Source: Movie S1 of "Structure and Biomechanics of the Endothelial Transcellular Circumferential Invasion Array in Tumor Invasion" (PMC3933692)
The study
The authors put human breast cancer cells (MDA-MB231) on a confluent layer of primary human endothelial cells (HUVEC) and examine the endothelial actin-myosin system as cancer cells cross, either between endothelial cells (paracellular) or through a single one (transcellular).

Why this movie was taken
It is the live example of an invasion the authors class as paracellular. HUVECs express GFP-RLC (green), the tagged myosin II regulatory light chain, which marks myosin, including on stress fibers. Cancer cells are red (PKH26 dye). Endothelial borders are not fluorescently labelled here; the authors judged them by transmitted light, not shown. Left: colour merge. Right: GFP-RLC alone, intensity inverted, so more myosin signal is darker. Spinning disk confocal, 100x objective, one image every 4 min, 75 frames (about 5 h if each is one time point). No clock or scale bar is visible in the supplied frames; time zero is not the onset of invasion.

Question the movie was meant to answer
What, if anything, happens to endothelial myosin-containing fibers near a cancer cell during paracellular invasion?

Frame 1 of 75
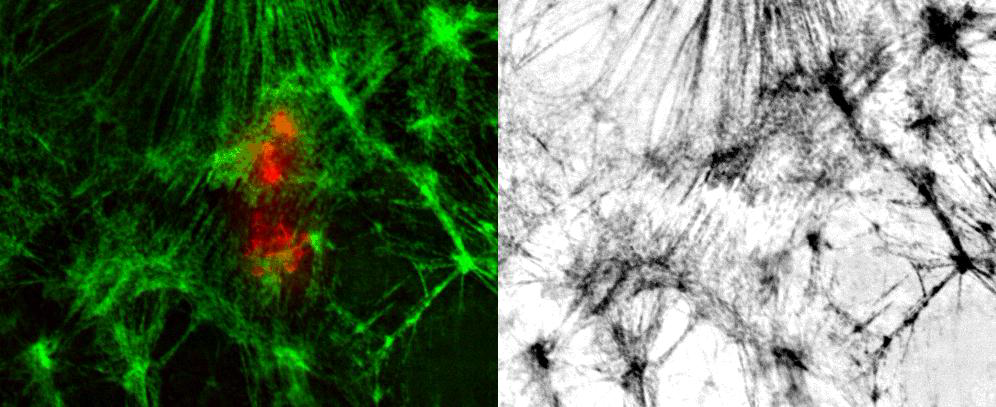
The endothelial monolayer is a barrier that holds itself under tension. Non-muscle myosin II pulls on actin in stress fibers anchored to the substrate and in bundles along cell borders, and known regulation runs through phosphorylation of its light chain, the subunit tagged here. Only the HUVECs carry GFP-RLC, so the myosin seen is endothelial, while PKH26 marks the cancer cell's membranes. A paracellular invader must part a junction between endothelial cells and spread underneath; the movie asks whether nearby myosin fibers pull, bend, reinforce or come apart as it does.

At this point the endothelium is already contractile and unevenly organised. Long parallel stress fibers fan out on one side of the cancer cell, finer fibers run past it, and thick cables and star-shaped nodes gather myosin elsewhere, probably where bundles converge. The cancer cell is already in contact with this network: its dye forms a compact mass and a flatter, irregular patch, perhaps a body and a spreading part. Dense myosin lies beside the compact mass and a small focus abuts the flatter patch, yet fine fibers persist around and between them. Whether those accumulations are responses to the cancer cell or were there before cannot be told from one frame, nor can its depth or the junction's position.

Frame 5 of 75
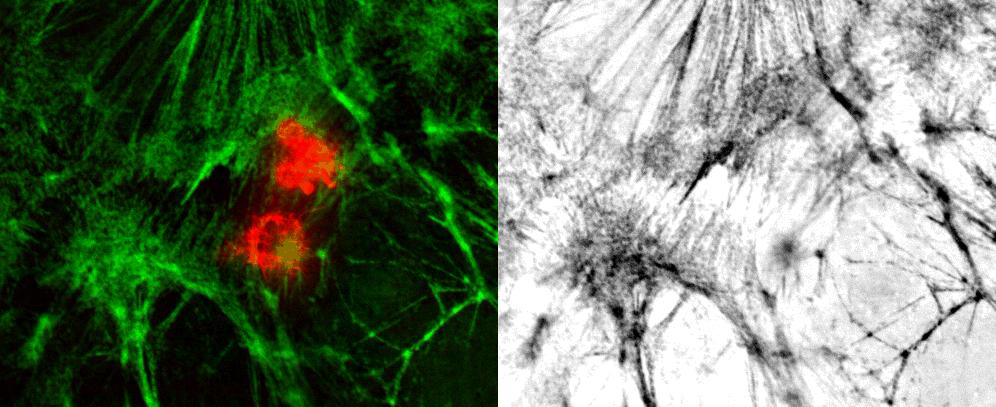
The cancer cell is actively remodelling its surface while the endothelial myosin network beside it reorganises without wholesale loss. Over about 16 min the upper dyed mass breaks into rounded lobes, then enlarges in this plane into a cluster with small buds, shifting toward the thick myosin cable. That fits blebbing, in which the cancer cell's own cortical contraction pushes out membrane, though a change in depth could also enlarge it. The lower patch now has rounded, ring-like outlines too, so my "spreading part" reading is weaker; it could be a second cell.

In the endothelium, the dense myosin beside the upper mass draws into a narrow, tapering bundle edging a myosin-poor space, probably local contraction or bundling. Fine fibers still run between the masses. Distant nodes also fade, so general turnover or focal drift contributes. The diffuse GFP-RLC spot under the lower mass could be out-of-focus myosin or dye bleed-through. None of this yet demonstrates junction opening.

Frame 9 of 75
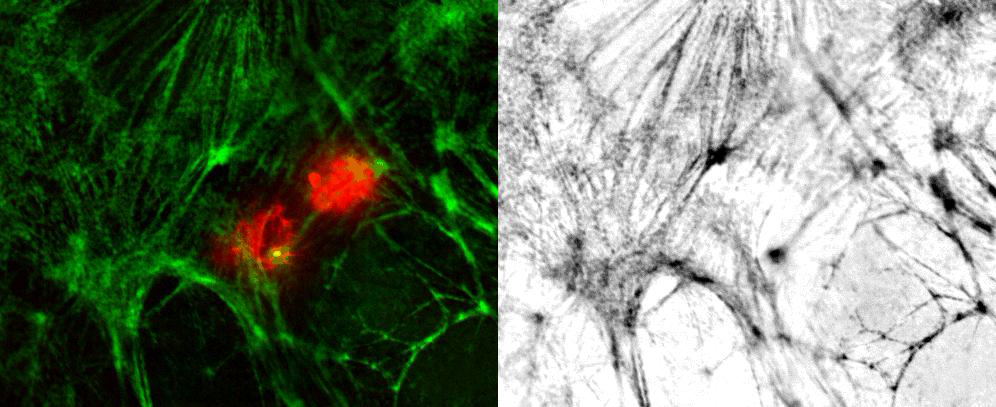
The endothelium is drawing some of its myosin into compact nodes while the cancer cell's upper mass crawls or is carried across it. Over about 16 min the tapering bundle shortens into a star-shaped node where stress fibers from two directions now meet, and the myosin-poor space it edged partly fills with fine fibers. This suggests local contraction and re-linking of tensioned fibers, not wholesale disassembly.

The upper mass rounds up, then blebs again as it moves toward the thick cable. The cable blurs and weakens nearby, and a myosin focus lies at the mass's advancing edge, but other myosin-rich areas change too, so cause is unproven. The lower mass stays put and thins into folded, ruffle-like membrane, so independent behaviour favours two cells.

The spot under it sharpens into a dense focus. My bleed-through idea now looks unlikely, since the intensely dyed upper mass gives no such spot; myosin gathering at the contact or rising into focus both fit. Junction opening remains undemonstrated.

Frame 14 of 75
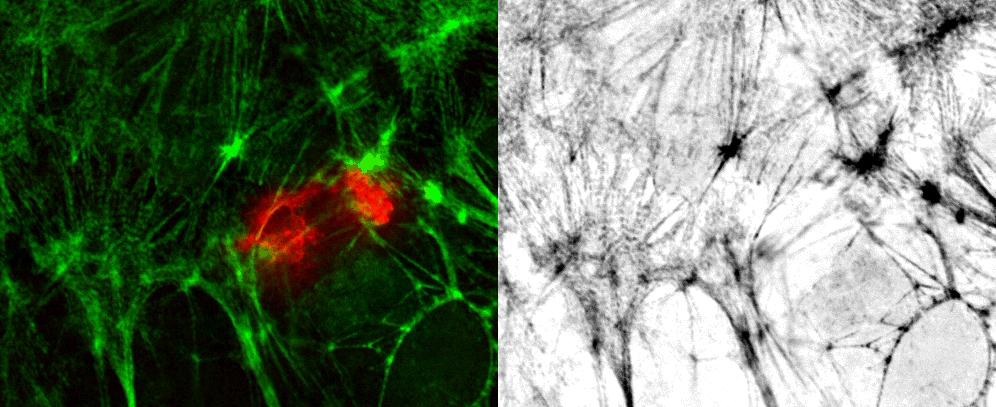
The endothelium concentrates myosin right where the upper cancer mass touches it. Over about 20 min the small focus at that edge grows steadily into a dense, star-shaped node with a spike pointing away from the mass, while the thick cable shrinks to a separate branched node joined to it by thin strands. This is probably contraction gathering cable myosin into foci, perhaps after the cable yielded or lost anchorage; new recruitment could add to it. Nodes farther away also compact, so the cancer cell need not be the only trigger.

The upper mass narrows and elongates against the node, budding blebs. The lower mass spreads toward it until dyed membrane nearly or fully bridges them, which weakens my two-cell reading: they may be parts of one cell.

The lower myosin focus persists, then blurs and largely disappears in the last 8 min, so it was transient or left focus. Fibers still run beside both masses; no junctional gap is demonstrated.

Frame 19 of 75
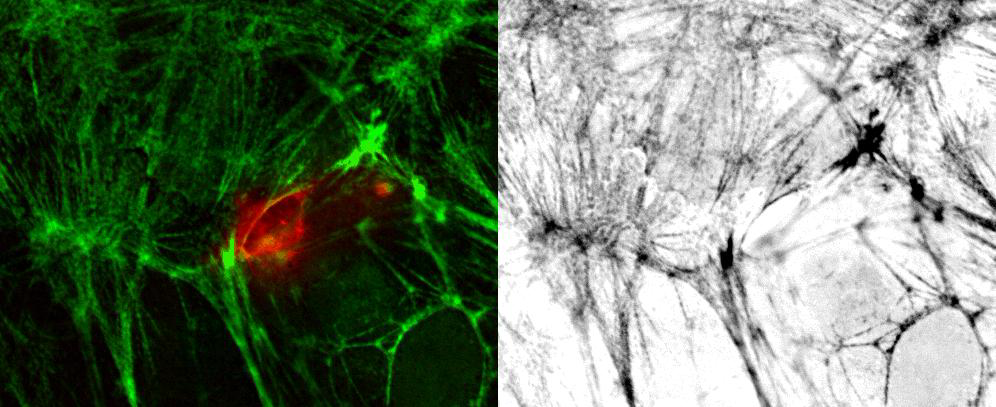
The cancer cell pulls back or leaves the focal plane at one end, while beside its other part a narrow myosin-free slit opens along a bowed endothelial fiber. Within about 4 min the upper dyed mass collapses to a few beads, later one small round body, exposing a myosin strand where it had been. Retraction into the lower mass or a change in depth both fit; diffuse dye between them fits out-of-focus membrane.

The upper myosin node outlasts the mass, so it does not need that contact to persist. It shifts away and sends a tail back along a line toward the lower mass. At that mass's opposite end, a compact focus appears by about 8 min and lengthens into an existing stress-fiber bundle, probably local contraction or recruitment. A thin myosin fiber bows around the lower mass's smooth edge, perhaps a bent junctional cable, and along its inner side a lens-shaped slit clears of fine strands until it lacks even diffuse GFP-RLC. That could be a first opening or cytoplasm pressed aside.

Another star-shaped node fades and its fibers thin, while scalloped endothelial edges border a separate myosin-poor zone nearby. Fiber loss is therefore local; an open junction is possible but unproven.

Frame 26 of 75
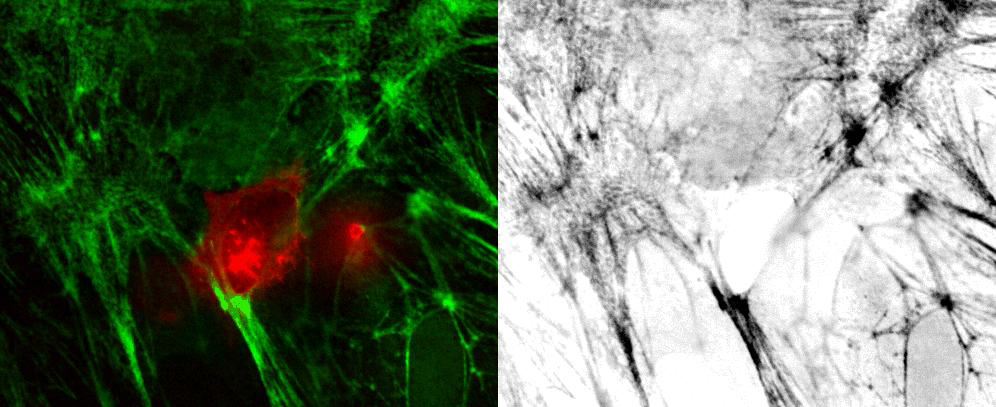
The cancer cell is now widening a place in the endothelium that excludes myosin, the strongest sign yet of an opening through the monolayer. Over about 28 min the narrow slit beside its smooth edge grows roughly sixfold into a broad oval lacking even diffuse GFP-RLC, nearly all of it in the last 20 min, while dyed membrane spreads into a flat, angular shape over and beyond it. Cancer cell spreading, endothelial contraction pulling the margins apart, or both could drive this. A similar oval forms in the authors' transcellular example, so the hole itself does not reveal the route, and without a border marker displaced cytoplasm cannot be ruled out.

Myosin fibers mostly bound the opening: the curved fiber is pushed outward and thins, strands from the upper node run along the opposite margin, and the focus at the lower end merges into a thick, splayed bundle, probably bearing tension.

In the endothelium above, by contrast, parallel stress fibers hold for about 12 min and then fade by 20 min, leaving mostly diffuse signal. Local disassembly is plausible, though a tilt in focus could contribute. The upper node compacts but persists. A small dyed body remains apart, wrapped in a broad blurred halo, so part of the earlier upper mass probably sits out of focus and did not retract.

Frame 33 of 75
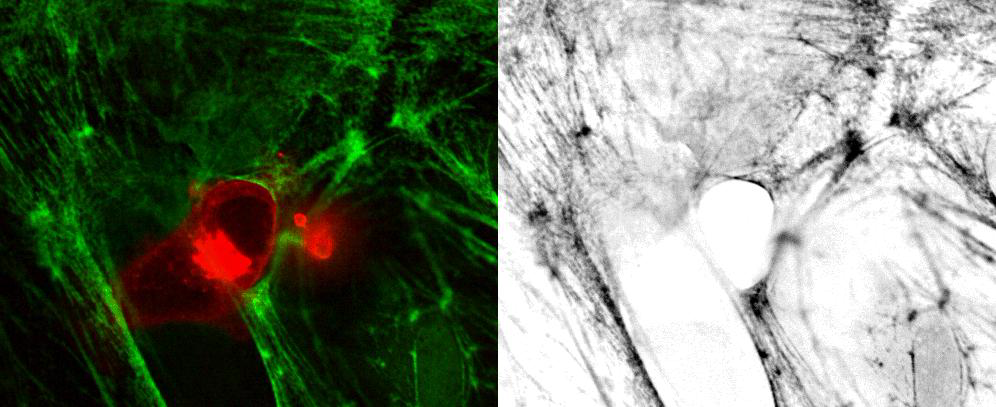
The cancer cell now has its body in the oval opening and pushes a broad sheet out beneath or between the endothelial cells. Its outline smooths, and a dye-poor area, probably the nucleus, clears beside a bright mass likely to be internal membranes. The sheet reaches the long myosin bundle on the far side. The opening rounds more than it enlarges, which fits a body filling a hole held by tensioned margins.

Endothelial myosin responds unevenly. A thin arc sharpens along the upper and outer rim, and a short, blurred band beside it darkens by about 20 min, then weakens; local contraction or shifting focus could explain both. Meanwhile the fiber mesh between the opening and the long bundle fades to diffuse signal or none, and the thick lower bundle loses density. Where the sheet spreads, fibers are therefore lost or swept aside into the long bundle, which becomes straighter and more continuous. One faint strand still crosses the cancer cell, so the endothelium has not fully parted there. The small dyed bodies remain separate.

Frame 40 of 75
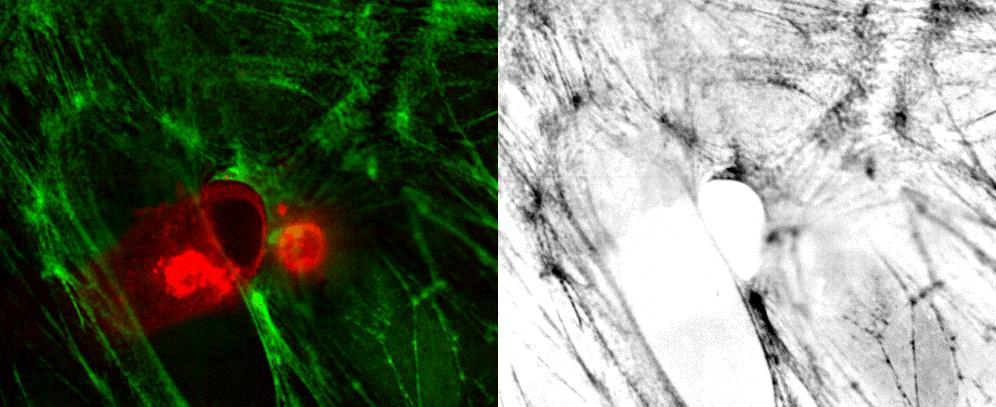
The cancer cell is moving its contents out of the opening and under the endothelium, while the opening narrows around what remains. Over about 28 min its bright internal-membrane mass crosses beneath the faint strand into the spread sheet, and the sheet's dye reaches past the long bundle. The dye-poor area, probably the nucleus, stays behind and becomes narrower, which fits a large, stiff nucleus passing late. The strand now forms the opening's straight side, continuous with bundles at both ends, so it is more likely a taut endothelial margin than a leftover fiber.

Endothelial myosin is redistributing. The thin upper arc thickens into a dense cap, mostly in the last 12 min, and a focus at the neighbouring corner lengthens into a bundle. Local contraction could be closing the margin, though the cell's departure could also let it relax inward. Meanwhile the long-lived upper node breaks into diffuse patches and the long bundle splays and weakens, so its earlier consolidation was temporary. The separate dyed body rounds and enlarges, overlapping blurred myosin, perhaps at another depth.

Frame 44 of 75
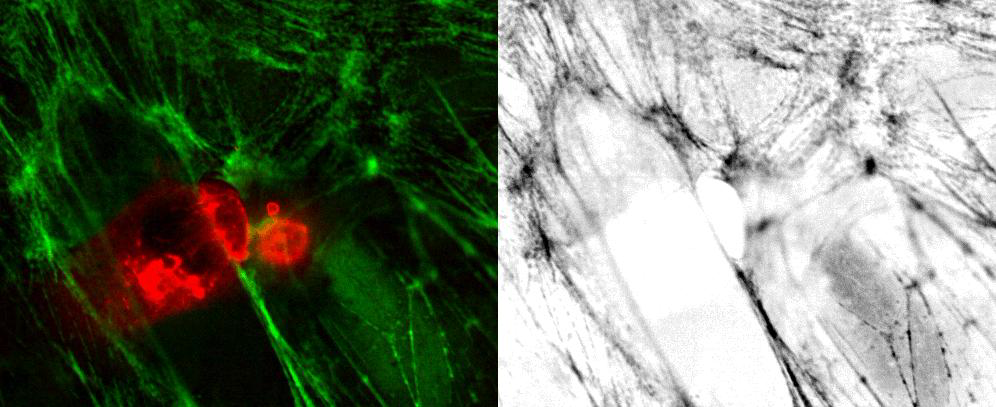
The cancer cell is now probably bringing its nucleus through the opening, and the endothelial strand it crosses briefly loses almost all its myosin signal. The dye-poor area shrinks inside the opening while a matching one appears across the margin within about 8 min and enlarges by 16 min. At 12 min both sides hold dye-poor areas, as expected of a nucleus squeezed across the margin; a large vacuole or change in depth is less likely. The internal-membrane mass keeps moving ahead, and dyed membrane gathers along the margin and fills the trailing part, fitting a collapsing rear.

The strand's GFP-RLC contrast drops to roughly a seventh at 8–12 min, leaving only broken traces, then returns to its starting level by 16 min on the same line. The nucleus could have stretched, thinned or broken the strand, or lifted it out of focus; the timing fits all of these.

The opening narrows as its outer rim moves inward. Its dense myosin cap, however, disperses into a node tied to a sharpening bundle, and the lower corner focus thins into a straight, tight bundle. Closure therefore goes on without a growing myosin ring, and tensioned margins following the shrinking cell is the simpler reading. Diffuse signal emerging in a neighbouring endothelial cell suggests some focal drift, so changes in fiber sharpness need caution.

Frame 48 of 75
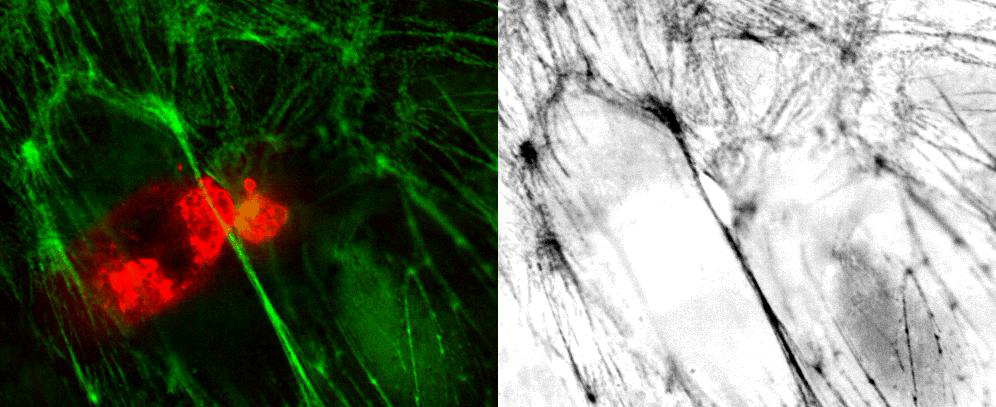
The cancer cell is hauling its rear through the nearly closed opening. Its dye-poor area, probably the nucleus, now lies wholly beyond the margin strand. From about 8 min, the dyed membrane packed against the strand spills across it as a mottled mass, leaving a thin, shrinking remnant behind. The strand runs unbroken across this tail, so the cell probably slides beneath it.

Endothelial myosin reinforces one side of the gap. The strand's faint upper stretch thickens until it joins a compacting node to the lower bundle as one straight cable, which suggests rising tension or recruitment, though focus may add to it. The rim's corner node meanwhile breaks into diffuse patches, yet that rim closes toward the cable. Closure is therefore lopsided and still shows no myosin ring, supporting margins that follow a shrinking rear.

The separate dyed body stays beside the closing rim and overlaps a growing myosin patch; endothelial myosin gathering at its contact or a depth change both fit.

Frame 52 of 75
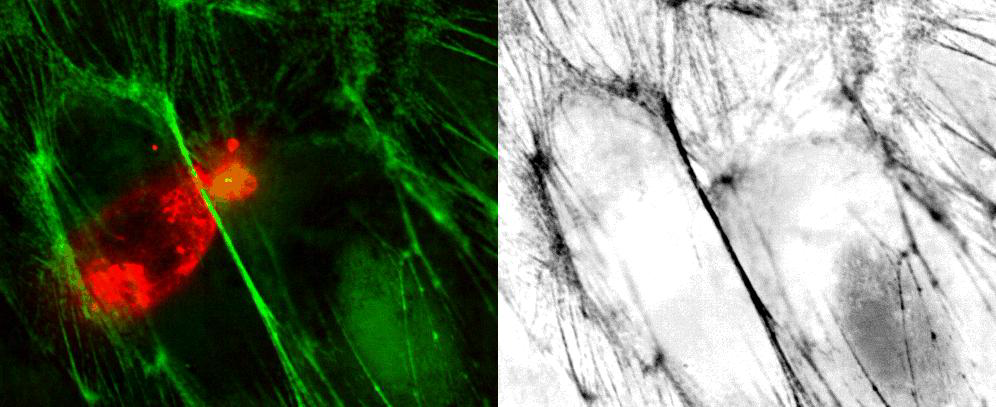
The cancer cell has nearly finished crossing: most of it lies beyond the margin strand, and it is now spreading beneath the endothelium. Its packed rear membrane flattens along the strand while the dye-poor area, probably the nucleus, broadens and the internal-membrane mass moves on toward the long bundle. A small dyed tail stays in the opening, which changes little for about 12 min and then shrinks to a sliver.

Endothelial myosin strengthens the strand over the passage site, making it denser and more even along its length. Its upper node meanwhile loosens into a broad mesh, so myosin may be shifting into the cable, or tension may be aligning it. The dense node near the cell's front likewise spreads into a fibrous band.

On the closing rim, the myosin patch compacts into a star-shaped focus that travels with the separate dyed body toward the strand. Physical linkage, or the rim carrying both, would explain this. Closure is still lopsided, now with a local focus but no complete ring.

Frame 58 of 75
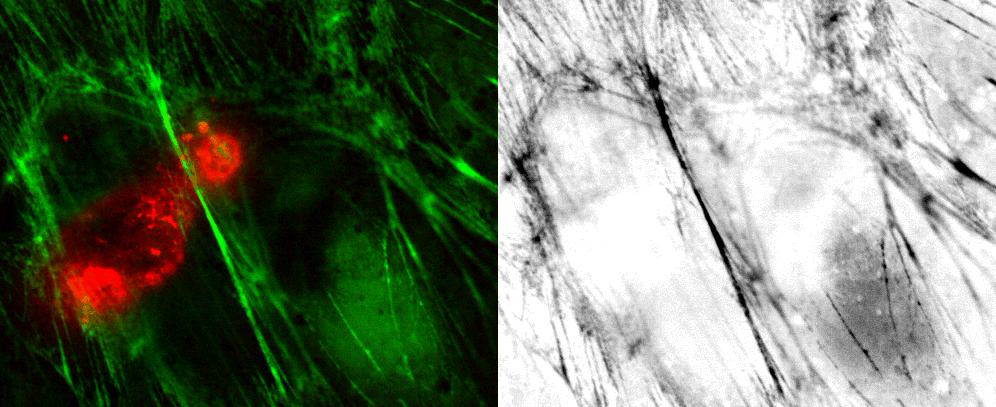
The endothelium has closed, or almost closed, the gap: within about 8 min diffuse GFP-RLC from the neighbouring cell reaches the margin strand, and the cancer cell's tail thins to beads and threads there. Its body lies beyond the strand and its rear edge pulls away, leaving a tapered corner at the crossing site. The mottled membrane near that corner opens into a network, fitting a compressed rear relaxing as it spreads.

Closure outlasts the star-shaped myosin focus, which vanishes within 4 min while the separate dyed body remains, so my idea of a linkage moving them together is weakened. The strand stays continuous but frays over the tail late on, with fine fibers splitting off, perhaps as its load is redistributed.

In the neighbouring endothelial cell, a new myosin arc forms within about 8 min, anchored at a node, then widens into several fibers, suggesting that stress fibers are rebuilding. A focus beside the lower strand forms and disperses, and the long bundle loosens. Under the separate dyed body, a faint new myosin patch appears in the last 4–8 min. Recovery is therefore local and uneven, with some focal drift possible.

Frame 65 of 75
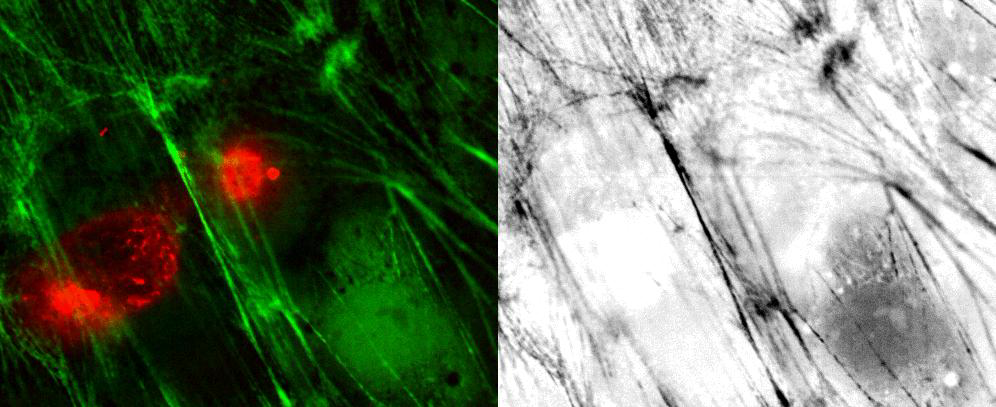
The cancer cell draws its rear away from the crossing site and settles beneath the endothelium, while the neighbouring endothelial cell rebuilds fibers where the opening was. Dyed threads tie its rear to the margin strand for about 12 min and then shorten, but a faint dyed tongue still points toward the strand, so release is incomplete. The tapered corner otherwise rounds off into a smooth oval body, as expected when a stretched rear loses tension. The GFP-RLC-poor zone travels with the body, so the cell still displaces endothelial cytoplasm.

Across the strand, long fibers appear parallel to it and converge on a compacting node, and the earlier arc becomes a fan of fibers from another node. The strand itself thins and splits, probably as load spreads to these fibers. Recovery is not uniform: distant myosin also condenses into dense clumps, perhaps where fibers collapse.

Beneath the separate dyed body, the faint myosin patch thickens into a rod within about 8–12 min, splits, and disperses by 24 min as the body moves off. After the earlier vanished focus, this could be another brief contractile pulse at that contact, but myosin passing through focus would look similar.

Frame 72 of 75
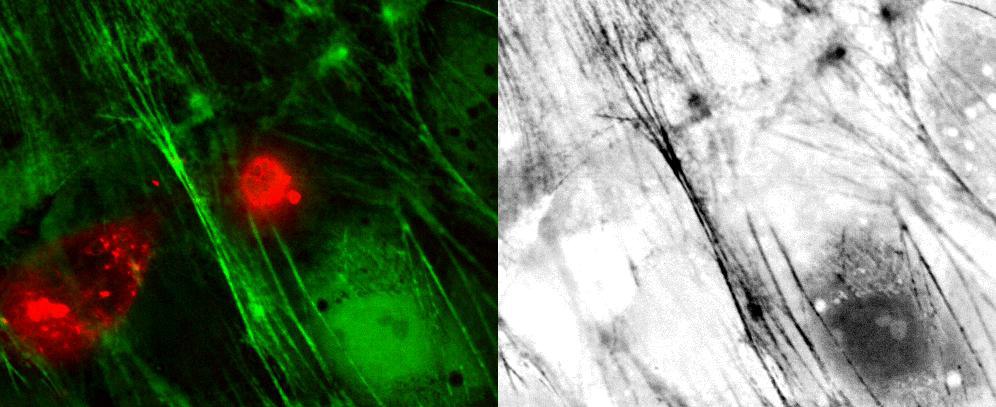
The cancer cell still has its rear drawn toward the crossing site. Within about 8 min its rounded rear tapers again toward the margin strand and stays pointed for roughly 16 min, before the tip recedes as the body moves on. A residual tether or a renewed protrusion could both explain this.

The endothelium keeps the crossing site spanned, with no reopening visible there. The strand spreads into several parallel fibers, splaying at its upper end, while a mesh thickens at its lower end by 16–20 min and then loosens. This supports load being shared among fibers. A neighbouring node compacts and then disperses.

Recovery remains patchy: the fan in the neighbouring cell weakens, and the bundle over the cancer cell's front largely fades. Near that front, a smooth myosin arc sharpens at about 8–12 min, running from the strand's upper end, and then fades, probably an endothelial border. From about 16 min a narrow myosin-poor slit opens at the arc's far end, perhaps a retracting endothelial edge, although focal drift could contribute. The separate dyed body blebs briefly and rounds up, without a comparable new myosin patch.

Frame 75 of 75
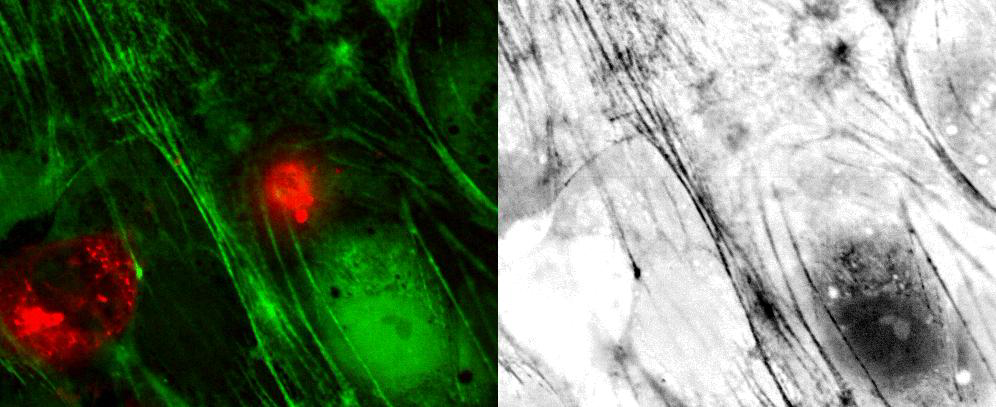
The cancer cell's rear lets go of its pointed shape and rounds up beneath the endothelium, while endothelial myosin gathers at its trailing side. The taper persists for about 8 min, then is gone by 12 min, which fits detachment and recoil, though a tip leaving focus could look similar. A tiny GFP-RLC focus on that edge grows steadily and ends up on a thin fiber running back toward the crossing site. This is probably a new or newly loaded stress fiber ending where the endothelium meets the cancer cell.

The margin strand loosens into parallel fibers, and a thin myosin arc sharpens again from its upper end, perhaps along an endothelial border. The crossing site stays closed, but the myosin-free slit near the cancer cell's front about doubles in area, so the endothelium may be parting or being displaced there; focal drift remains possible. One nearby node disperses within 4 min while a farther one becomes star-shaped, so remodelling is not confined to the invader. The separate dyed body drifts away over persisting fibers.

Over the movie, myosin fibers near the opening were lost, displaced and rebuilt locally. The margin strand almost lost its myosin signal as the nucleus crossed, then recovered and thickened.

